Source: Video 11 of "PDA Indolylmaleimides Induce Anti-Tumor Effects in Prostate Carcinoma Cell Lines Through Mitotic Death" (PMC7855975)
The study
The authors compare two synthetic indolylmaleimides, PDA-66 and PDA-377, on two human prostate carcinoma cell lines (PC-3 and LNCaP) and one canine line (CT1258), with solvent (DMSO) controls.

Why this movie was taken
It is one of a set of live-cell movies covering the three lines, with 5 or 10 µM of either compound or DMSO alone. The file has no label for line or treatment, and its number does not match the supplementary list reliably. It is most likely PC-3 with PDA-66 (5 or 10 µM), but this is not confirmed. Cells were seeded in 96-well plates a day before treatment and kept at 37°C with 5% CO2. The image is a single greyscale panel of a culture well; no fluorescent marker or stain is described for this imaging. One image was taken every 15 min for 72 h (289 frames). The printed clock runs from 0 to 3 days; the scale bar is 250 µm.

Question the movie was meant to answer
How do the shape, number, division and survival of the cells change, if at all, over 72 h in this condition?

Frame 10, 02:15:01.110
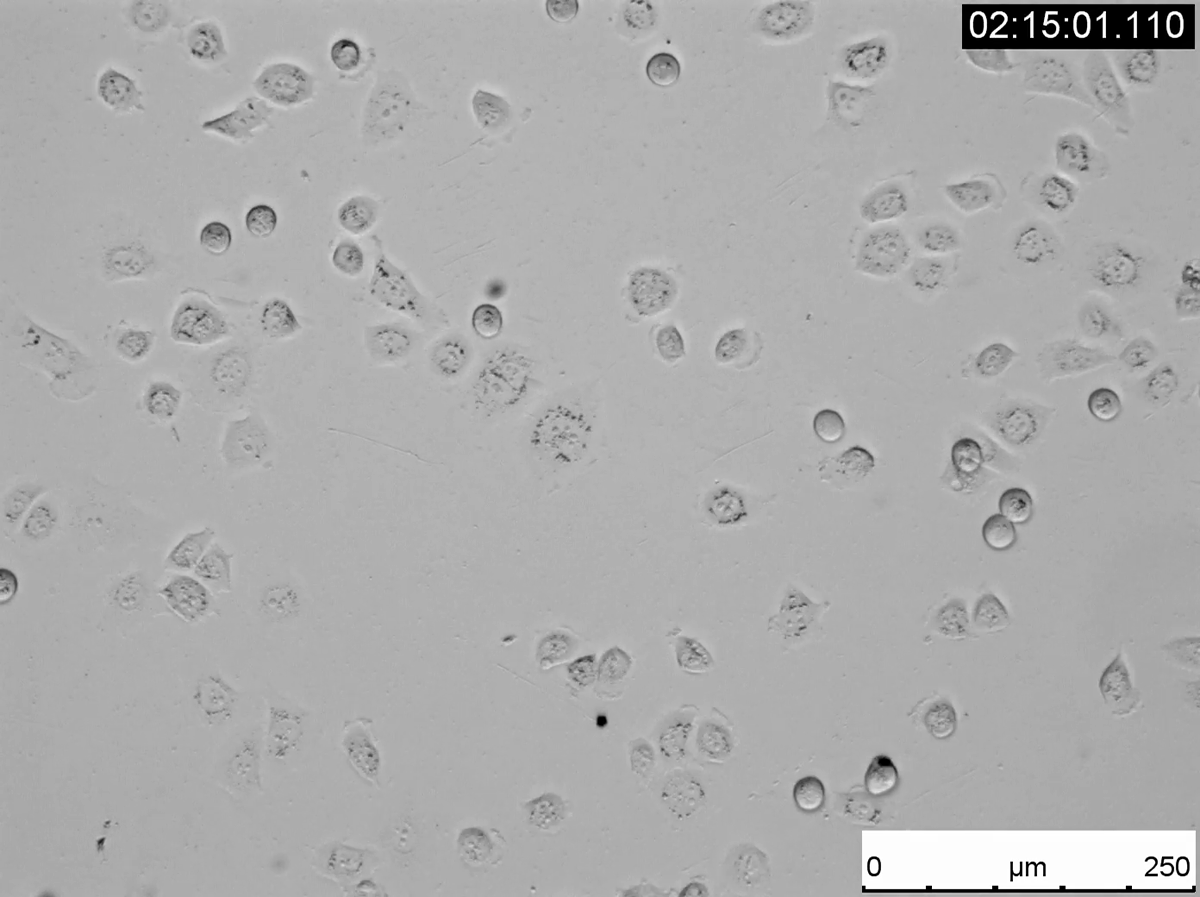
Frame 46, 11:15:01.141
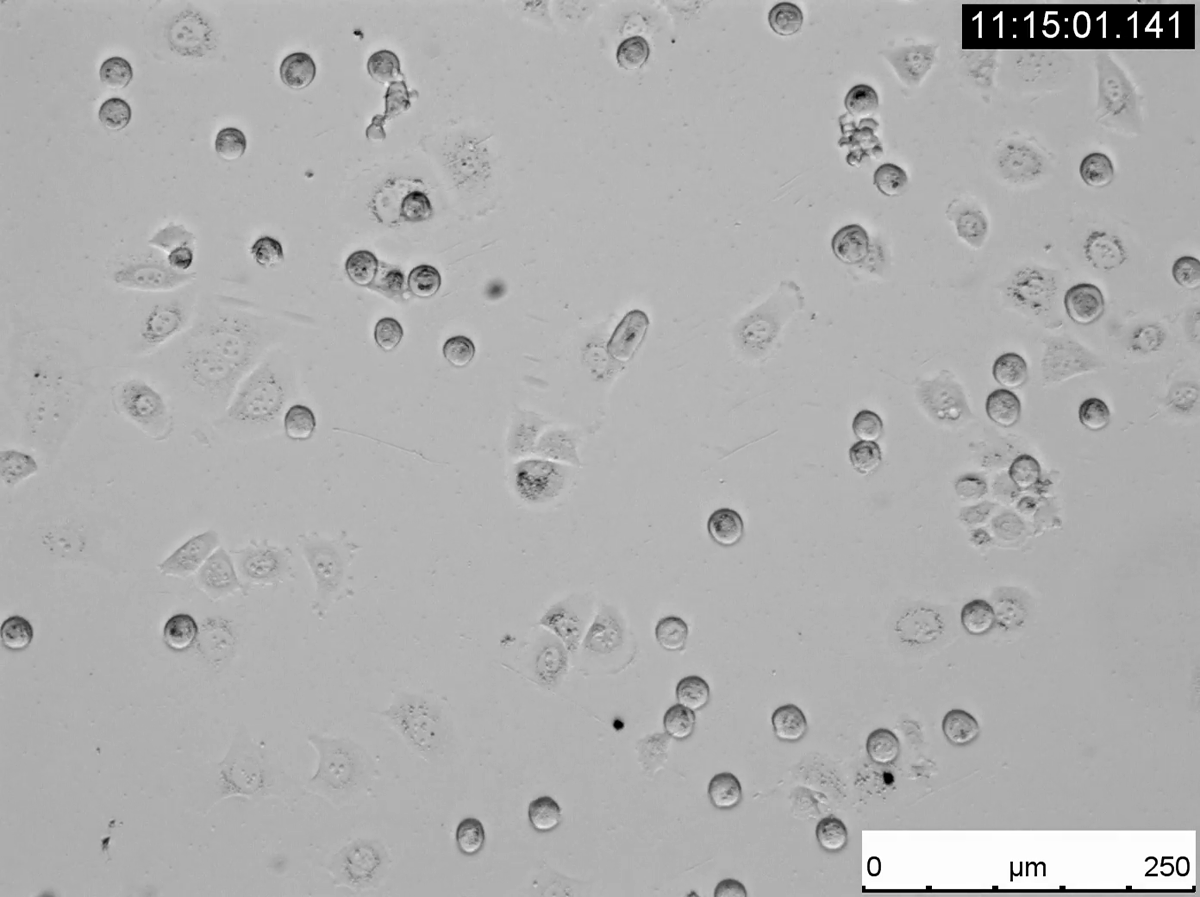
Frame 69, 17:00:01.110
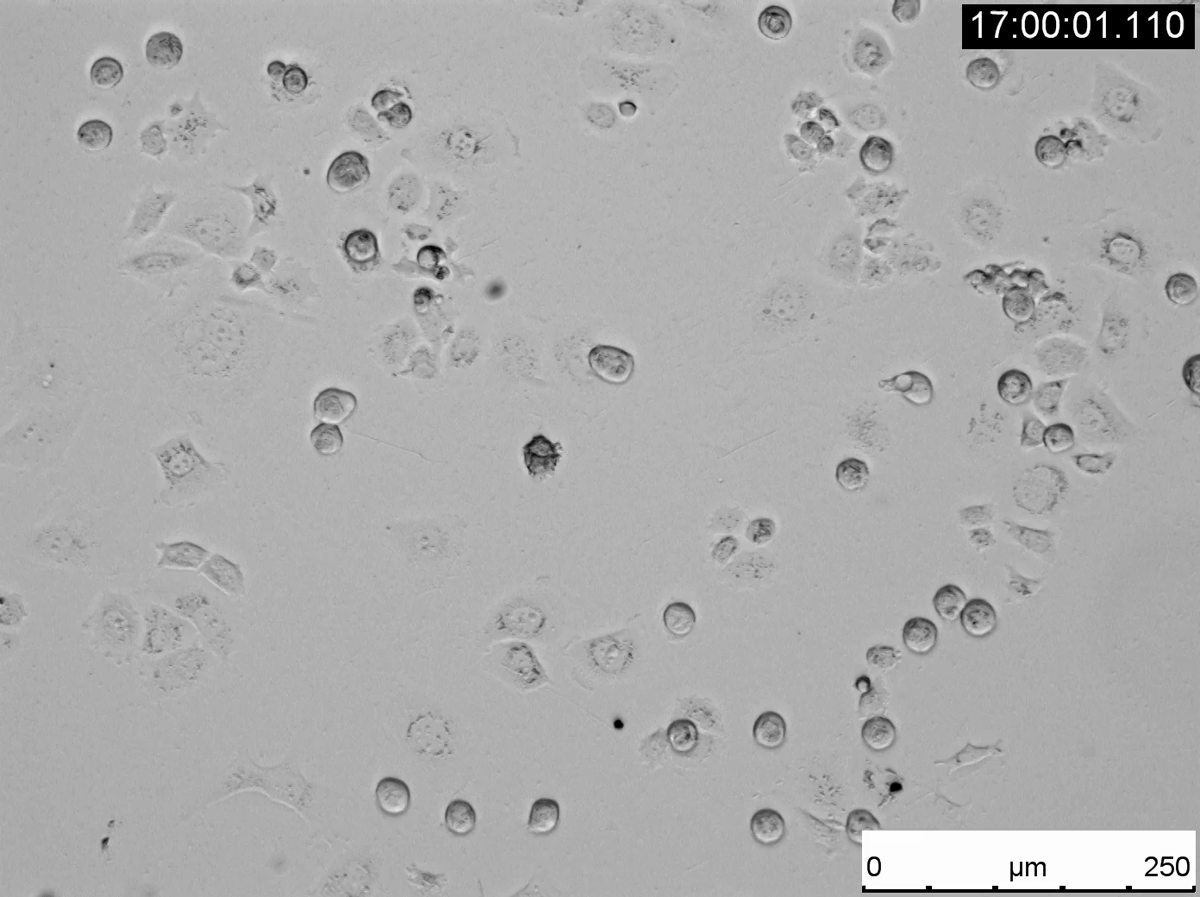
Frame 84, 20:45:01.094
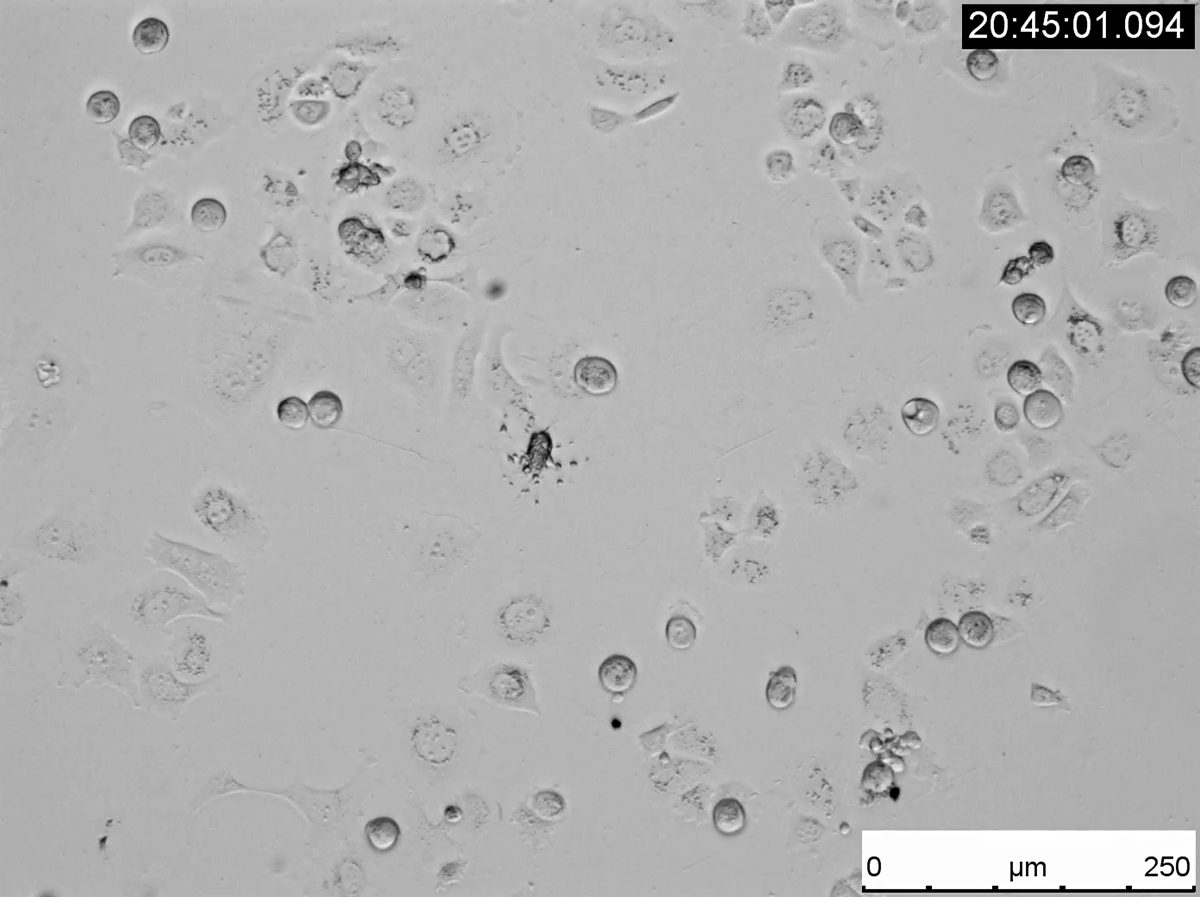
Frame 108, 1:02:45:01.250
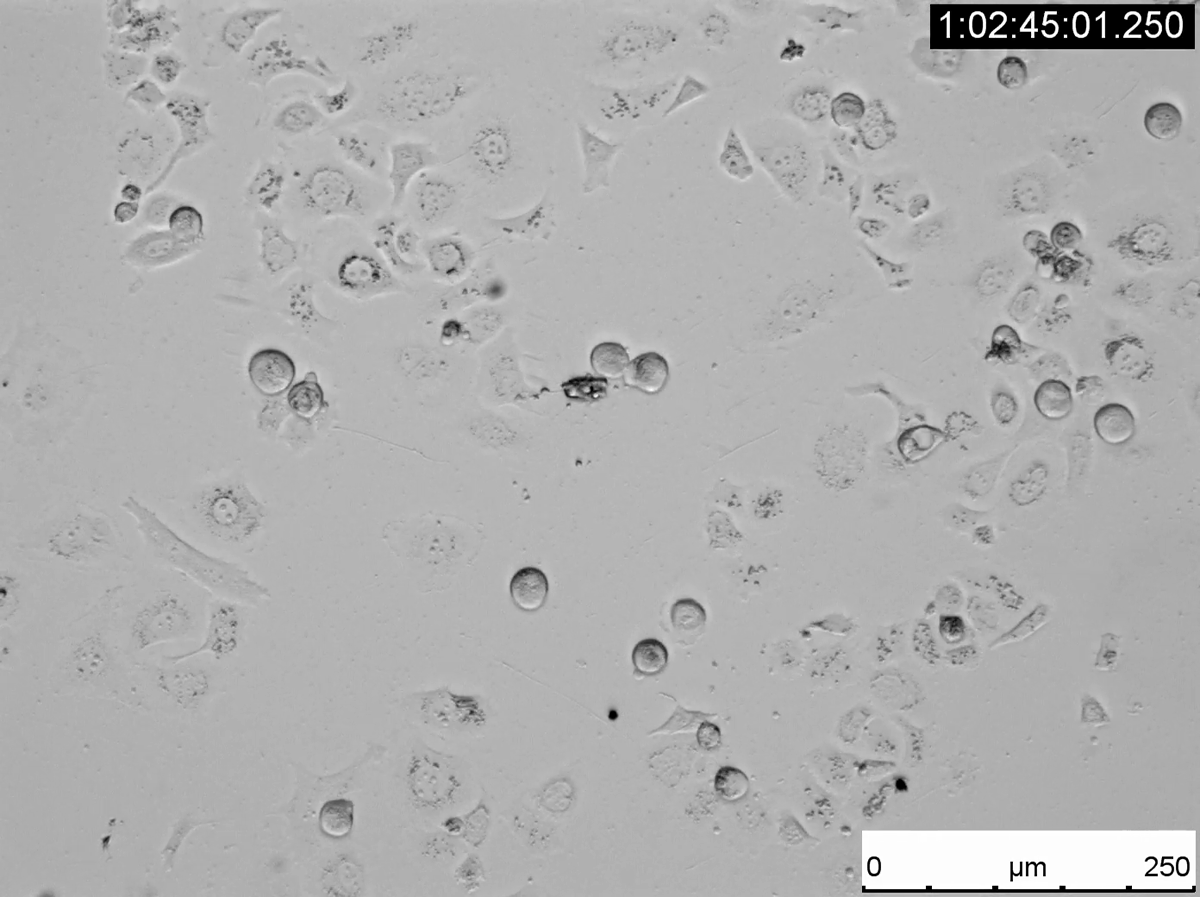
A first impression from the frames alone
One cell keeps a large clear internal cavity for about 35 h, through rounding and re-spreading. Seen: small clear spaces appear by about 02:00 and form a large cavity by 06:00. The cell rounds by about 14:15 with the cavity changing between crescent, lens and ring shapes, then re-spreads at about 1:02:45 to 1:04:45 with a single round clear body that shrinks over the next hours. The notes did not follow it. Inference: this may be a giant vacuole tolerated and later resorbed, or a cell-in-cell (entotic) structure being digested; the ring and crescent forms fit either. Unlike the later multi-vacuolated cell, it survives. Identity is inferred from steady position.

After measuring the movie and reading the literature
Clear vacuole before rounding, later in one daughter
One cell in a probably drug-treated culture builds a large clear bubble from small ones, nearly loses it, rebuilds it, rounds up for about 13.5 hours, and then appears as two cells, one of which holds a bubble that slowly shrinks away.

This rests on one cell. What would settle it, a DNA marker and a fluid-phase tracer, is not available, so division and vacuole continuity are readings of shape.

The first reader thought one cell kept one cavity for about 35 h and survived. Frame by frame, the cell path holds but the story changes.

The cell starts flat without a cavity. From 01:15 small clear vesicles appear and merge; by about 7.5 h the cavity is some 11 µm across. It nearly vanishes at 8-9.5 h, and vacuoles grow again before the cell rounds at about 13.5 h. No neighbour is swallowed during the birth phase and no contents are visible, which argues against an engulfed cell as its origin.

The cell then stays rounded or nearly so for about 13.5 h. Early on, the vacuole is pushed into a knob and drawn back. Later the views are crescents, lenses and rings. These fit a turning vacuolated cell, but they are weaker evidence than they look: rounded cells in Video_2 can also appear as clear rings with overlap lenses, and the detector found no persistent track in this interval.

At 27 h the cell blebs violently, and at 27.75 h two bodies stand together, one with a round vacuole, one smaller without. I read this as delayed mitotic exit, matching a neighbour that blebs into several unequal pieces and the unequal daughters in the paper's Figure 2. A flat cell beneath and a failed area measurement leave room for a second cell leaving instead. In the carrier the vacuole shrinks from roughly 130 px to under 20 px by about 39.5 h; the carrier later turns granular and still.

Transient clear vacuoles are repeated: two other cells here, one in Video_10, one in Video_2. None of these four repeats the passage through rounding. I cannot say whether a drug causes any of it, since movies are unlabelled and contrast differs.

The paper names no vacuole in the parts read or searched. Nearest is the reversible giant vacuole of detached cells (PMC11542918); growth by fusion is known from an indole-containing inducer (PMC3118192). Only the passage through mitosis-like rounding into one of two products would be new, and two short searches found no such report. I file it as a new case of a known kind, modest in interest, and a little under even odds for the full sequence.

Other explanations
(a) Cell-in-cell with digestion, about 8%: would explain rings and crescents. Against: the cavity begins as small empty vesicles, no neighbour disappears into it at frames 1-30, contents are smooth and bright, and it shrinks and regrows. An inclusion during 83-108 is less firmly excluded.
(b) An attached or enclosed second cell leaving at 109-112, not division, about 15%. For: the oval at frame 107 and the underlying flat cell; no area conservation was measured. Against: one body at frame 55, no merger seen afterwards, and a similar split in a neighbour.
(c) Two unrelated vacuoles, one before and one made during or after rounding, about 25%. For: the cavity had already nearly vanished and re-formed once (frames 33-53), and there is no persistent detector track at 54-112. Against: visible by eye in most frames at 54-82.
(d) Neighbour's blister or simple bleb, about 4%: it bulges outward at 57-62, but was inside the spread cell before and inside again after.
(e) Identity switch before frame 109, about 3%: followed frame by frame.
These can overlap. Drug cause versus background vacuolation: untested; movies are unlabelled and contrast is unmatched.

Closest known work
Nearest, opened in passages: PMC11542918, a giant unilocular vacuole formed by a macropinocytosis-like process in detached, actin-disrupted MCF-10A cells, broken up and eliminated after re-attachment. Same: one giant reversible vacuole lost as cells re-spread. Differs: there it needs detachment and actin disruption; here it first forms in a spread cell. Left as new, if true: presence through a mitosis-like rounding and then in one of two products, which the passages read do not describe.
Also opened in passages: PMC3118192, an indole-containing compound causing macropinosomes that coalesce into large vacuoles in glioblastoma; same growth by fusion, but many vacuoles and death.
Abstracts only: PMC4329815 and PMC8261248 (reviews); PMC11139033 (GSK3 inhibitors increase macropinocytosis) and PMC3922486 (PDA-66 a potential GSK3β inhibitor), a possible link not tested here; PMC4445067 and PMC6014977 (ER-derived drug vacuolation in PC-3M and PC-3).
Two short searches for inheritance of a large vacuole by dividing mammalian cells returned none.

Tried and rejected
Blob detector over 289 frames: tracks the focal vacuole at 20-33, 47-54 and 112-145, but not through rounding, where rims and lensing mimic or hide a cavity; no area is claimed for frames 54-111. Two short tracks (104-109, 183-193) and Video_1's edge track were not inspected. False positives on viewing: frame 53 at x 172, a blebbing cell; Video_10 track at x 1162. Area before and after the split: segmentation merged neighbours (1,062-3,068 px) and was discarded, so it gives no support to division. Treatment comparison by detector counts rejected: background 100 to 176 grey levels between movies, and labels missing. The first reader's 35 h continuous cavity and single surviving cell are rejected.

